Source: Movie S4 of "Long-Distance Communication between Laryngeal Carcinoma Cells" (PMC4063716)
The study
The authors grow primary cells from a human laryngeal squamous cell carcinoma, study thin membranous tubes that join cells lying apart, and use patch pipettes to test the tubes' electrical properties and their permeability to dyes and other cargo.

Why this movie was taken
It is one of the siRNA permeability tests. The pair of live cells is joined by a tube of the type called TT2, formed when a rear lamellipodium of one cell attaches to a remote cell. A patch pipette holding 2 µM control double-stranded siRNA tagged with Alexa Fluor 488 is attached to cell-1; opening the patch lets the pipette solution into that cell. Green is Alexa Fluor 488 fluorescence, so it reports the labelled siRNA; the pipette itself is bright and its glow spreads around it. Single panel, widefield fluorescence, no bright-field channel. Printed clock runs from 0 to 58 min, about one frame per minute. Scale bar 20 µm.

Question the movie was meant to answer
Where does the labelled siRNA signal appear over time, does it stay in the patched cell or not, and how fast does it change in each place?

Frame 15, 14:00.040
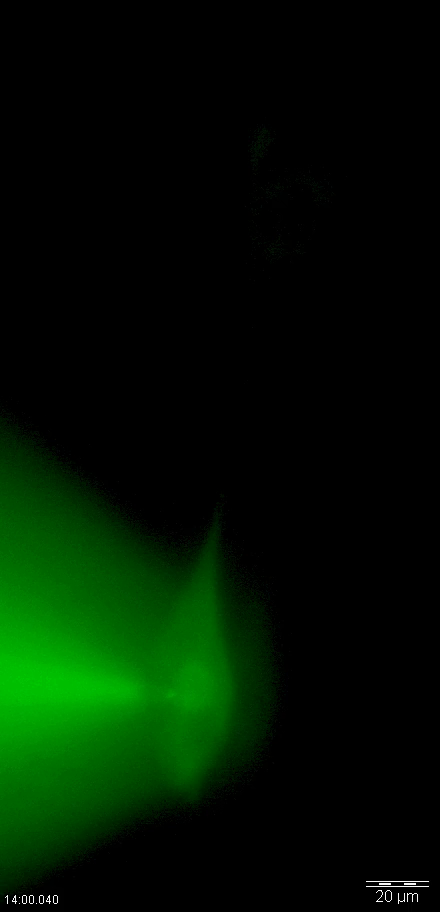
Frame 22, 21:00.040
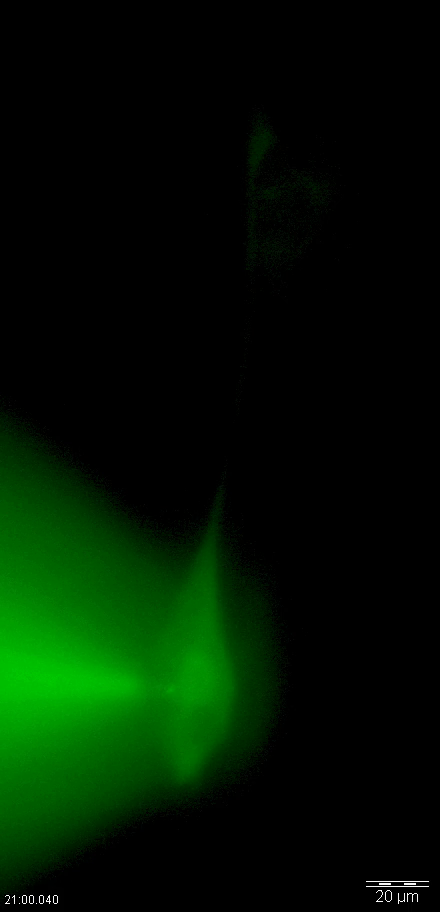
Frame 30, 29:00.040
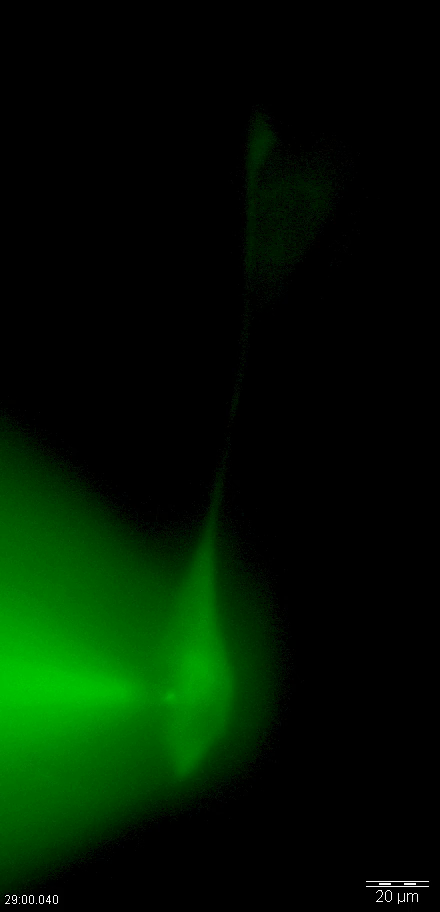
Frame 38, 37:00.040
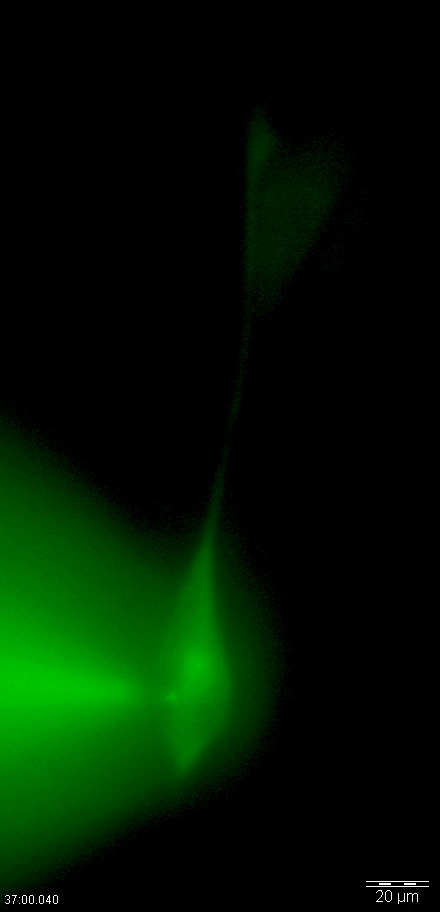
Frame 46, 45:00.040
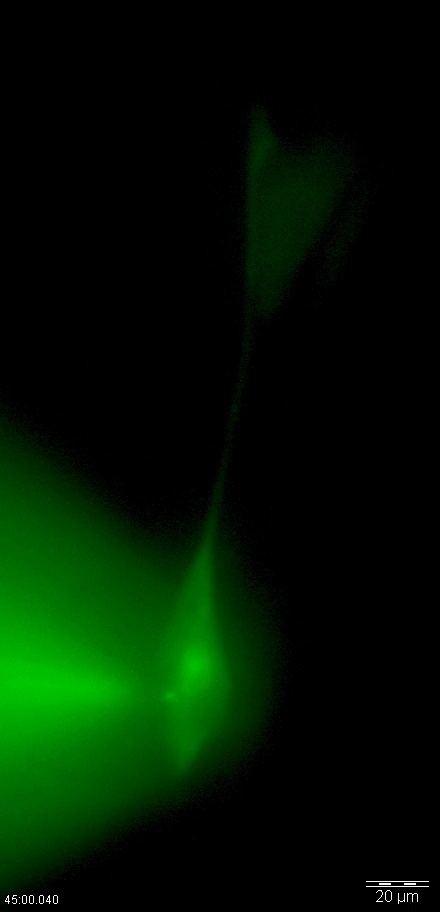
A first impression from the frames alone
Label reaches a far-side marginal patch of cell-2 before the cell body nearer to cell-1. Seen: a small patch on cell-2's far side emerges at about 11-14 min. A line along cell-2's margin then links it to the tube, while the body behind that line stays near baseline and fills clearly only after about 19-21 min. The patch later levels off and the body slightly outshines it. A tube simply opening into the near end of cell-2 should not fill the far side first. Inference: the TT2 may run along cell-2 and end in its own terminal lamella. The patch would then still be part of cell-1's compartment, and the slow step would be a junction or small opening between patch or margin and body. Other possibilities are a thin marginal channel of cell-2 or a third cell. This would place the permeability barrier at the contact rather than in the tube bore.

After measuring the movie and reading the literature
Tube's end-foot fills before the receiving cell
In the one cell pair filmed, labelled RNA reaches the tube's own foot lying on the second cell before it seeps into that cell, as the paper itself says and plots.

What is not tested comes first. No membrane marker, electron microscopy, connexin stain or blocker was applied to this contact while the patch and the cell body were both followed, and none of the three other movies opened loads a dye. Everything below on order and timing is one of one cell pair.

Cell-1 is loaded with fluorescent siRNA and a tube from it reaches cell-2. The first reader noticed that a patch on cell-2's far side lights up before the body nearer to cell-1, and guessed that the patch is the tube's own end.

The observation holds. The patch reaches half its final level at 18 min, the margin line at 26, the body over the nucleus at 34 and the tip closest to cell-1 at 36. Because the movie's black level hides dim signal, I compared equal thresholds and an assumed hidden pedestal; the order stayed, and it exceeds pixel noise. The body overtakes the patch at 44 min. Two measurements limit the claim. The body starts rising by 15-16 min in places, so it is slow rather than flat. The free tube, which must carry the label, becomes visible only at 19-20 min, after the patch, so visibility depends on thickness and focus as well as arrival.

The interpretation is supported, and it is the authors' own. Figure 8A-B shows the tube lying along cell-2 and ending in a 'paw' at this place. Text and movie legend say that siRNA diffused to the paw and then slowly accumulated in cell-2. Figure 8E plots paw and cell-2 separately, the paw rising first. Evidence for gap junctions comes from other cells: Cx43 clusters in a paw, gap-junction gating, lower siRNA permeability of TT2 than of open tubes, and an octanol trace that halts filling of cell-2. That trace resumes after washout at a lower slope, and octanol is not selective.

So the order and geometry are seen; the membrane at this contact and the gap-junction route are inferred. A small opening of another kind remains possible, and a filling model could not identify the donor compartment. Threshold crossing moves inward from the margin, but half-times inside the body are nearly flat, so side transfer along the tube is not established.

Related papers place Cx43 at tube ends in macrophages and neurons and test siRNA passage by connexin in HeLa cells. The nearest is the source paper, which already reports and plots the finding. Nothing new is left in the main claim, so the score is low.

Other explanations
1) Open tube into cell-2, order produced by thickness, background or clipping. For: the tube itself is first visible after the patch. Against: order holds at equal thresholds and with a pedestal, the body ends brighter than the patch yet starts later, and raw data show it too. About 0.04. 2) Thin marginal channel or lobe of cell-2. For: no membrane label. Against: phase contrast and the authors' outline place the tube end there. About 0.03. 3) Third cell. Against: the patch is continuous with the TT2 line. About 0.01. 4) Paw of cell-1 with a small opening that is not a gap junction. For: the movie cannot exclude it. Against: octanol halt in another experiment. About 0.12. 5) Free Alexa dye or fragments rather than intact siRNA crossing: untested by fluorescence; compatible with the same order, so not exclusive. A body-filling model driven by the patch (rms 0.36) fits hardly better than one driven by cell-1 (rms 0.41).

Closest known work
Nearest: PMC4063716 (opened), the same experiment, same reading, plotted; nothing is left as new in the main claim. PMC4710989 (passages opened): same group, HeLa cells; siRNA passage through gap-junction-containing tubes depends on the connexin, connexins at lamellipodial tips; the passages read give no paw-before-body kinetics. PMC5709493 (passages opened): HIV-infected macrophages, Cx43 at tube ends, dye coupling blocked by gap-junction blockers; different cell and dye. PMC3469499 (passages opened): Cx43 at nanotube-astrocyte contacts, electrical coupling. PMC4728487 (search abstract only): microRNA passes Cx43 channels.

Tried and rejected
Display clipping (equal thresholds, added pedestal), drift, repeated frames and early autofluorescence: none removes the order. Pixel bootstrap: the order exceeds pixel noise. Two-compartment fit to identify the donor: inconclusive, not used. Fill direction inside the body: weak margin-inward trend in threshold crossing, nearly flat half-times. A late strip right of cell-2 (onset 32 min) was noted, not pursued.

